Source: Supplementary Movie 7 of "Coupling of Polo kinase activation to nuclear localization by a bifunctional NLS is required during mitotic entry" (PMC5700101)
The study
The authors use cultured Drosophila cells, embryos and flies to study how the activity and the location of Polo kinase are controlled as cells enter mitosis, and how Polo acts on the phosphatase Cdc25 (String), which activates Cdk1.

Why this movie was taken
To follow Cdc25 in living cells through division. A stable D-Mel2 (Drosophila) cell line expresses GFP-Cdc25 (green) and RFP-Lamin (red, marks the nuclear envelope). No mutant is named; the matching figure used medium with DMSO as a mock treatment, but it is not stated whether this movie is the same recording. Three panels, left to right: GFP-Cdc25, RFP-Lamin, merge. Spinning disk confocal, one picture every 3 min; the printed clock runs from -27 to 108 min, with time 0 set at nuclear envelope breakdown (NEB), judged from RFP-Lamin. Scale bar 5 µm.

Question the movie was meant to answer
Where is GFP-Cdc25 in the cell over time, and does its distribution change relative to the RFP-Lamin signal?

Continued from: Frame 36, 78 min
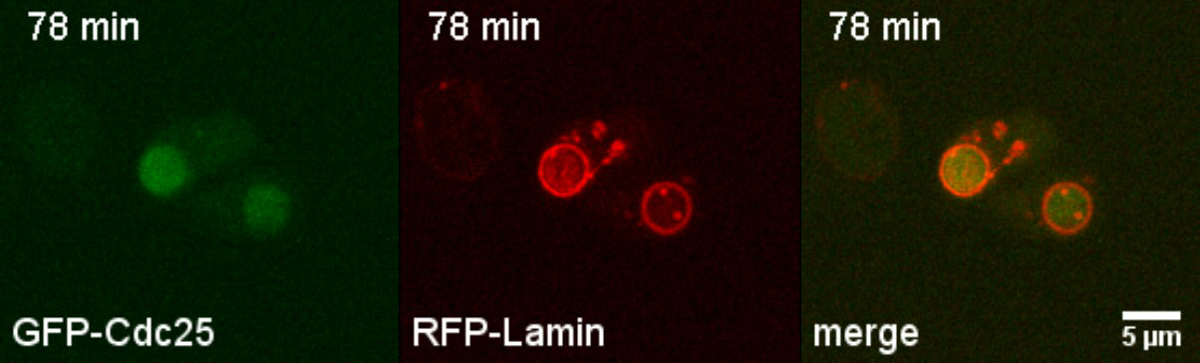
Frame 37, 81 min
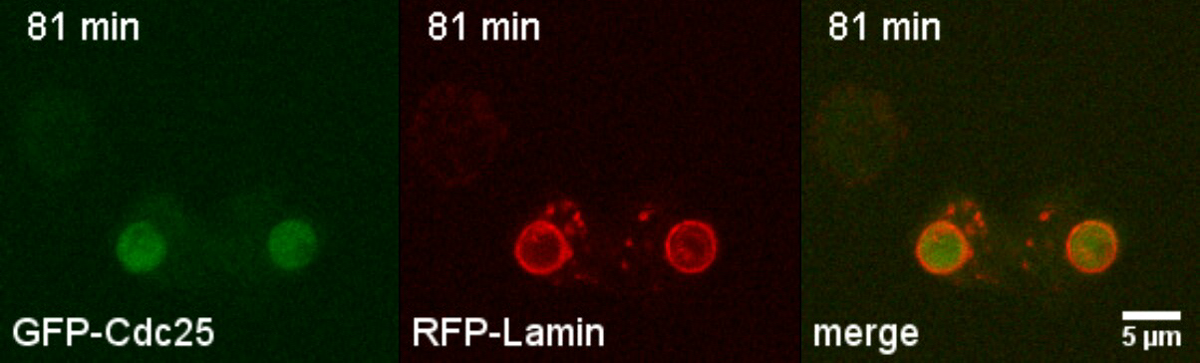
Both daughters keep Cdc25 nuclear while their nuclei swing apart again, from roughly 9.5 to 13 µm centre to centre in 3 min, the same spacing they had at 75 min. The weakly expressing neighbour stays put, so the daughters really moved, and the repeat suggests a rolling or swinging about their shared contact rather than crawling apart. GFP-Cdc25 in the sister's nucleus has recovered, which supports focus as the cause of its dip at 78 min. Both nuclei are now four to five times brighter than the cytoplasm, against about two and a half times at 63 min, so loading has continued slowly and nothing suggests new export.

Each nucleus now sits at the outer end of its cell, with extranuclear lamin scattered through the cytoplasm facing the other daughter. The sister's two spots have left its nuclear outline and separate spots lie outside, so true intranuclear foci now look less likely than surface clumps carried over the nucleus by rolling. In the first daughter the beaded strand is gone, but a blunt lamin bulge protrudes from the same flank. It could be the base of a retracted or broken envelope tubule, or a clump touching the rim.

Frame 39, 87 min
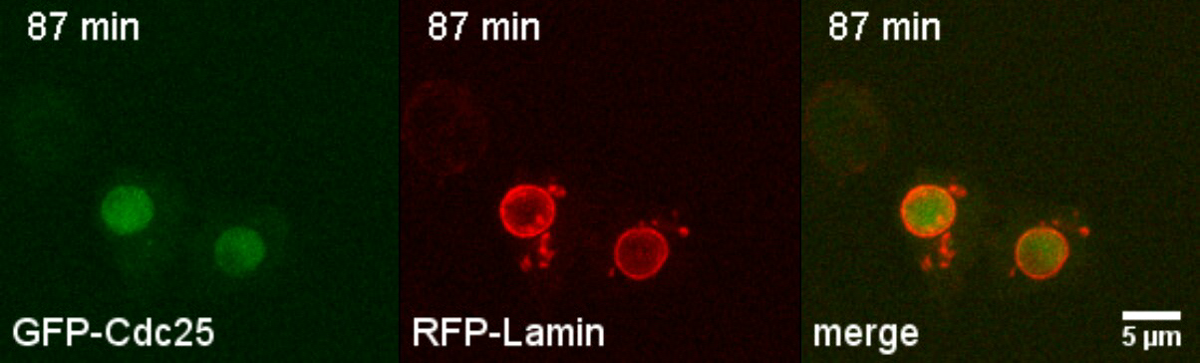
Both daughters are still adding to the Cdc25 in their closed nuclei while the pair turns. GFP-Cdc25 stops at each RFP-Lamin rim, now five to six times brighter than the faint cytoplasm, about twice the ratio at 63 min. The first daughter's nucleus brightens by about a fifth at 84 min and holds that at 87 min, so focus alone is a weaker explanation than continued import or new synthesis; its sister fluctuates more. Nothing suggests renewed export.

The nuclear separation at 81 min was temporary: the nuclei draw back from about 13 to 10.5 µm by 84 min, then hold that spacing while the line joining them tilts. Rolling or swinging of the cells, with their nuclei carried along, now fits better than steady crawling apart.

Extranuclear lamin shifts with the cytoplasm. The sister's spots change from the side facing the first daughter to mostly the far side, further evidence that facing the other cell does not position them. The first daughter's clumps regroup to two sides of its nucleus, and one chain reaches the rim close to a lamin focus just inside it. An envelope fold continuous with an outer tubule could produce that pairing, but chance overlap in the section could too.

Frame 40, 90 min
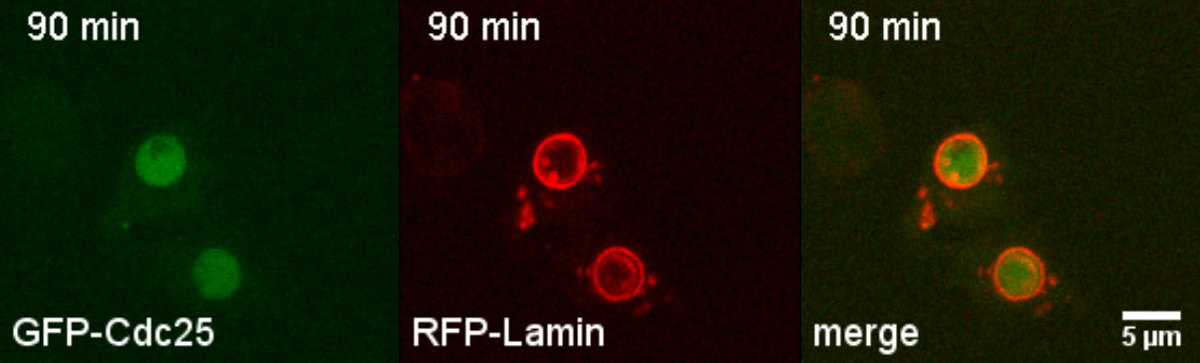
Both daughters keep Cdc25 in closed nuclei, now six to seven times brighter than the cytoplasm, while the pair swings round. The line joining the nuclei turns by roughly 45° in 3 min, yet their spacing stays near 10 to 11 µm and the weak neighbour stays put. This strengthens the earlier reading of cells pivoting about their contact rather than crawling apart.

The first daughter's nucleus now shows a GFP-Cdc25-poor patch near one edge, where RFP-Lamin is also low. This is probably a nucleolus turned into the section, though no nucleolar marker is present. Lamin foci bulge inward from its rim, and the sister shows a curved strand just inside hers; both fit envelope folds.

A faint GFP point coincides with the tip of one extranuclear lamin clump. Equally bright lamin elsewhere lacks it, so signal bleed-through is unlikely to explain it. A similar point was seen in the mother during mitosis, without lamin, and then in this daughter beside its clumps, so it is probably one lasting body that drifts in and out of the section. That argues against Cdc25 being trapped by lamin-coated membrane and leaves a vesicle, a small aggregate or autofluorescence.

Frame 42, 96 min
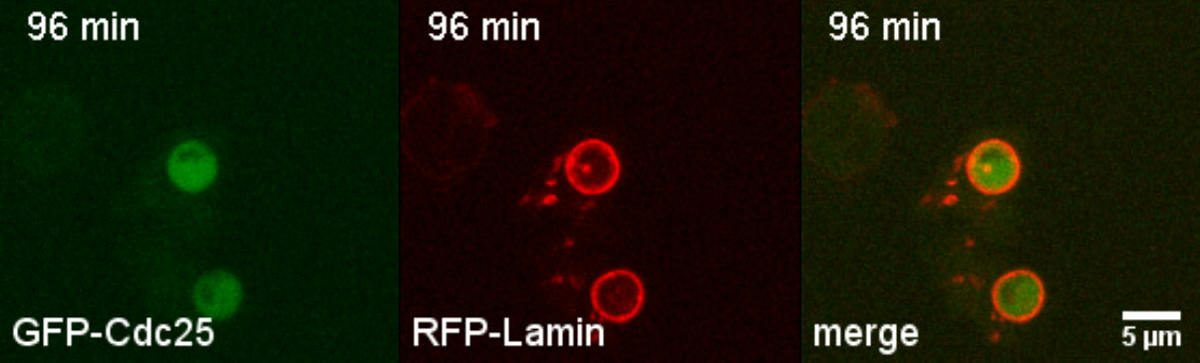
Both daughters still keep Cdc25 in closed nuclei, and the first daughter keeps one nuclear region poor in it. GFP-Cdc25 stays low in that patch through 96 min, near the side away from the sister, even as the rest of that nucleus brightens slightly, and the sister now shows a smaller, fainter dim area. Persistence through nuclear movement strengthens the reading of a nucleolus excluding Cdc25, although dense chromatin could do the same.

Lamin strands cross the first nucleus at 93 min, some over the patch, and give way to a single interior focus at 96 min. An envelope fold seen lengthwise and then end-on would explain this without new lamin assembly.

The extranuclear GFP point stays beside the lamin clumps faintly at 93 min, off the brightest lamin, and is lost by 96 min, as a small body leaving the section would be. The nuclei approach to about 9 µm, then return to 11 µm. The sister's clumps move to her opposite flank, probably as she rolls.

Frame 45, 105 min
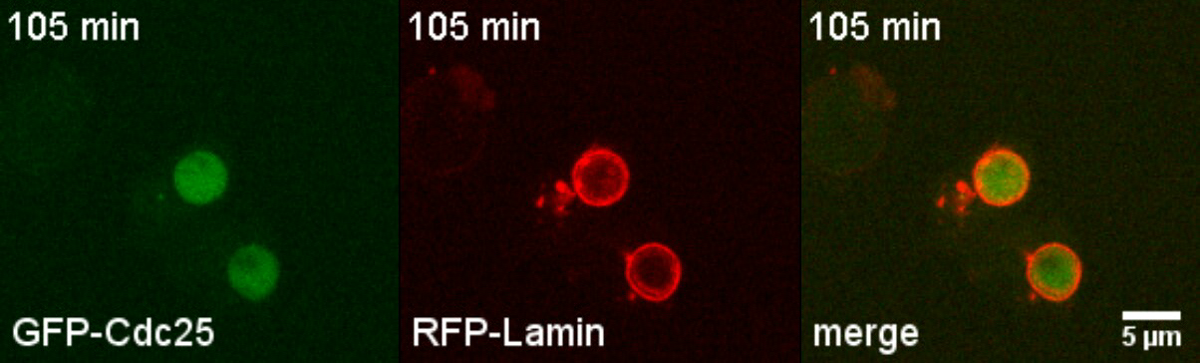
Both daughters keep Cdc25 inside closed nuclei, with no sign of new export about an hour after their envelopes re-formed. Since 63 min nuclear GFP-Cdc25 has risen by roughly two thirds in the first daughter and by nearly half in the sister, while the cytoplasm has fallen to about half, so the nuclei are now seven to eight times brighter than it. Slow import, retention and perhaps new synthesis probably all contribute; nuclei centring in the section could add a little. The first daughter has levelled off since 96 min. The nuclei separate to about 13 µm at 99 min, then swing back to about 9 µm. Both end slightly larger in outline, as interphase import would produce, though sections nearer their equators would look similar.

The first daughter's Cdc25-poor patch fades at 99 min and is essentially gone by 102 min. A nucleolus would not normally disappear in interphase, so it probably rolled out of the section. The sister shows an interior lamin focus at 102 min and, by 105 min, a second line just inside part of her rim, again fitting an envelope fold seen from different angles.

A GFP point reappears among the first daughter's extranuclear lamin clumps, which now reach the rim. It is probably the same long-lived body seen since mitosis, so its place among the clumps need not mean that they hold Cdc25.

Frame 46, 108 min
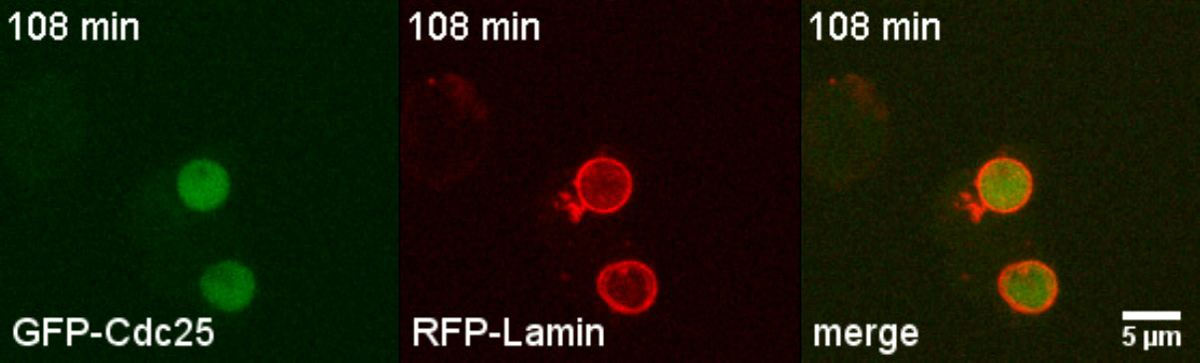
Both daughters end the movie with Cdc25 inside closed nuclei, eight to ten times brighter than the faint cytoplasm. The nuclear pattern regained by about 57 min, when the ratio was only twofold, has therefore strengthened rather than merely lasted, though it has not reached the G2 mother's. GFP-Cdc25 still stops at each RFP-Lamin rim, with no sign of export.

The sister's nucleus changes most: its round outline becomes uneven, flattened on the side facing the first daughter, with a lamin focus just inside that stretch. Local pushing that folds the envelope inward would explain both, though rolling of an already uneven nucleus could too. The first daughter's lamin clumps gather into a branched mass touching the rim, and the GFP point among them is out of the section again.

Across the movie, Cdc25 starts leaving the nucleus by about 15 min before its lamina opens and is mostly out by 9 min before, mixes back into the nuclear space at -3 min as the barrier fails, disperses through mitosis, and begins to return about 6 min after the rims close. Regulated transport or retention, probably controlled by phosphorylation, fits better than passive release at breakdown. Whether Polo drives it, and when Cdc25 becomes active, this movie cannot show.

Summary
Cdc25 activates Cdk1 by removing inhibitory phosphates, so its compartment affects which regulators and substrates it can reach. This G2 cell confines nearly all GFP-Cdc25 to its nucleus until about -18 min. Cdc25 then moves into the cytoplasm: a cytoplasmic rise is clear by -15 min, the nucleus has lost about a third by -12 min, and it is dimmer than the cytoplasm by -9 min, inside an unbroken RFP-Lamin rim. At -3 min the envelope is drawn to a pleated point, Cdc25 mixes back into the nuclear space and a faint lamin haze leaks out; the lamina opens at 0 min and is almost wholly dispersed by 12 min. Cdc25 stays spread through mitosis, dimming slowly.

The cell furrows by 39 min, and lamin rims close around two daughter nuclei by 45 min. Cdc25 is faintly nuclear again at 51 to 54 min, about twice the cytoplasm at 57 min, and keeps building to eight to ten times it by 108 min. Phosphorylation probably switches its transport or retention, with Cdk1 and Polo as candidates, but no kinase is labelled and GFP does not report Cdc25 activity. Other work in flies finds that Polo must enter the nucleus to trigger this relocation (PMC6119860).

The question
GFP-Cdc25 is nuclear in G2, leaves for the cytoplasm before the lamina opens, spreads through the mitotic cell and returns to both daughter nuclei. Its distribution therefore does change relative to RFP-Lamin, and the main change comes first: -15 to -6 min show relocation around a continuous rim, whereas the first clear gap appears at 0 min. The frames from 48 min show re-entry after the rims close, slower than the exit: the nucleus emptied in about 9 min but refilled over most of an hour.

For location, the movie answers clearly in this one cell, to within its 3-min interval; a companion cell with GFP-Cdc25 and Polo-RFP shows the same early exit, reversed by -6 min. It answers only partly how the exit occurs, because a closed lamina does not prove selective pores, and by -3 min selectivity is probably failing. It does not test Polo's role.

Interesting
1. The envelope gathers into one pleated point at -3 min, and the lamina opens away from it. Dynein pulling at a centrosome could tear the thinner side. I am confident of the pleats, moderately of the cause. Label centrosomes, microtubules and membranes, then deplete dynein or depolymerise microtubules.

2. Cdc25 starts to re-enter about 6 min after the rims look closed and goes on accumulating for most of an hour. Import may await pore maturation or Cdc25 dephosphorylation, and new synthesis may add to it. The lag and slow rise are fairly certain, their cause unknown. Compare a tagged inert NLS cargo and Cdc25 phosphosite mutants in the same cells.

3. Lamin clumps form outside the daughter nuclei after mitosis, persist for about an hour and sometimes touch the rim. They may be lamin-coated membranes, as some look hollow, or an overexpression artefact. A GFP point intermittently lies among one group, but a similar point was present in mitosis before any clump, so trapping of Cdc25 in them is unlikely. Test with endogenous lamin staining, membrane and pore markers, and electron microscopy.

